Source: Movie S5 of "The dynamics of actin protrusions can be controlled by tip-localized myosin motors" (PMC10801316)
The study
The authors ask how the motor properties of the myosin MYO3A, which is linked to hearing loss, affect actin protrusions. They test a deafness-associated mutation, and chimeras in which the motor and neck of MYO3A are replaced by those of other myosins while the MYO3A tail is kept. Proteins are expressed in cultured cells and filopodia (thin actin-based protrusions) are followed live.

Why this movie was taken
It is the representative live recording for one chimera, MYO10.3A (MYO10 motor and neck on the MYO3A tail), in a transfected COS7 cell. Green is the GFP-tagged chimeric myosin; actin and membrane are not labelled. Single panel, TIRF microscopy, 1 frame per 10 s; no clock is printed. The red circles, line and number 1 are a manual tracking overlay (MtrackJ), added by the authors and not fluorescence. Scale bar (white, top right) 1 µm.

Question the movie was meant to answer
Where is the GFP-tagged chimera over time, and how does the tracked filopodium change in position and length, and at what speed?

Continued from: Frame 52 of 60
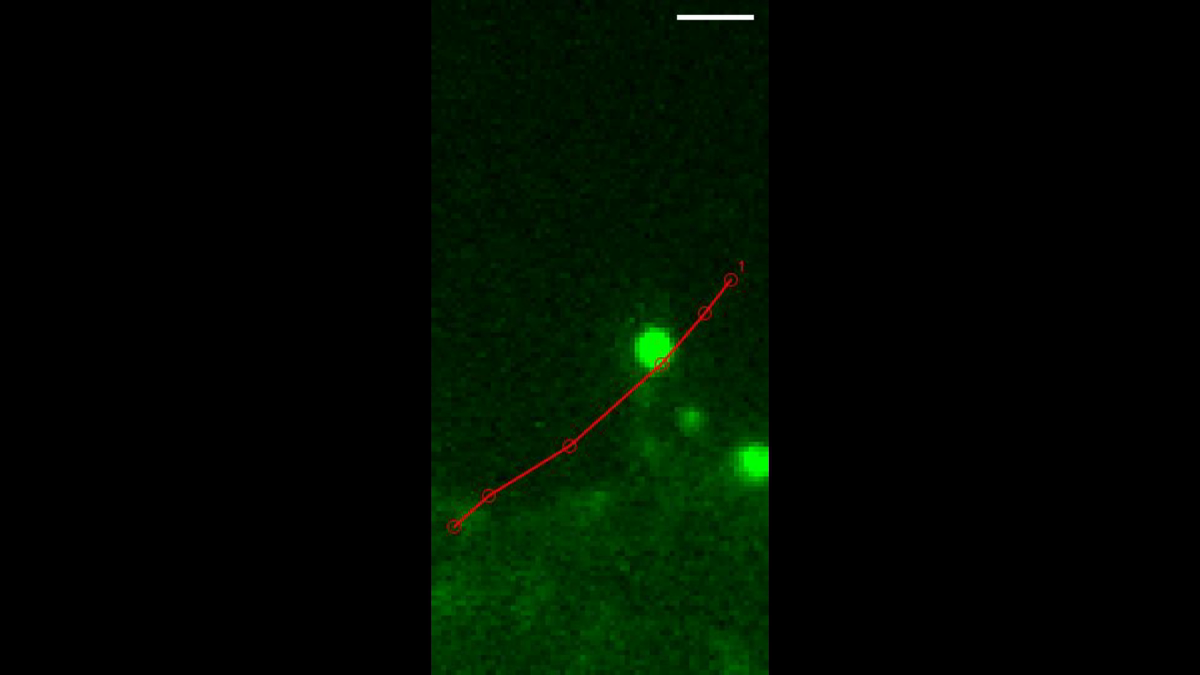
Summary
MYO10.3A uses its MYO10 motor and neck to walk toward actin barbed ends, so it can collect where filopodia grow. Tip position reflects polymerization minus retrograde flow. At 0 s the chimera lay in a streak and a spot along the COS7 margin. By 10 s an arm rose from the streak, and by 20 s a dense cap led it outward and sideways. A clear filopodium then elongated, fastest between 20 and 30 s, and slowed until 50 s. By 60 s it had stopped. It pivoted by 70 s, probably with slight shortening, then retracted at about 30 nm/s until the last image at 90 s. The chimera stayed at the tip throughout, while shaft signal was weak and changeable. Along the margin, chimera clusters regrouped repeatedly. One near the base advanced from about 70 s at roughly 40 to 45 nm/s, probably leading a second, slower protrusion. The likely cause of arrest is polymerization falling to, then below, retrograde flow, but neither was measured.

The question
The movie answers this partly. Localization is clear: the chimera moves from the margin (frame 1) to the filopodium tip (frame 10) and stays there during growth (frame 28), pivoting (40) and retraction (52). The file holds only ten recorded images, each repeated over several frames, so speeds here take successive images as 10 s apart, the stated interval. If the authors left images out, the true speeds would be lower. The tracked tip covered about 4.9 µm in 50 s, averaging roughly 100 nm/s. Successive speeds were about 60, 125, 160, 90 and 55 nm/s, but the early path includes sideways sweeping. Growth along the final axis was about 3 µm in 30 s, or 100 nm/s. The peak resembles the 160 nm/s reported for elongation with full-length MYO10 (PMC10790087, PMC11527427). Length is only approximate because the base is unlabelled: visible length fell from roughly 2.5 µm (frame 28) to under 2 µm (frame 52). The authors' track omits retraction. One cell cannot show how the motor changes speed.

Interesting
1. The cap was brighter during retraction (frames 46 and 52) than during late growth. Motor accumulation may therefore not sustain extension. In other work, tips with more MYO10 move more slowly, and accumulation stops once retraction begins (PMC11527427). The second point makes a change in TIRF depth a serious alternative here, and display saturation hides peak brightness. My confidence is moderate to low. Imaging with a membrane reference, plus FRAP at the tip, would test motor number and turnover.

2. Elongation slowed stepwise from 30 to 60 s while the cap persisted. Falling polymerase activity, less actin monomer at the tip, membrane tension, drag from crowded motors or faster retrograde flow could each cause this. The slowing is clear; the cause is unknown. Actin speckle imaging would separate polymerization from flow, and labelled VASP or formin would test polymerase loss.

3. The chimera cluster swept along the margin before the filopodium extended outward (frames 1 to 10). MYO10 clusters move laterally before filopodia form in other work (PMC5651867), so the MYO10 motor may confer this behaviour. My confidence is low, because edge remodelling could look similar and only three images cover it. Faster imaging with labelled actin, comparing MYO3A, this chimera and a motor-dead version, would test it.

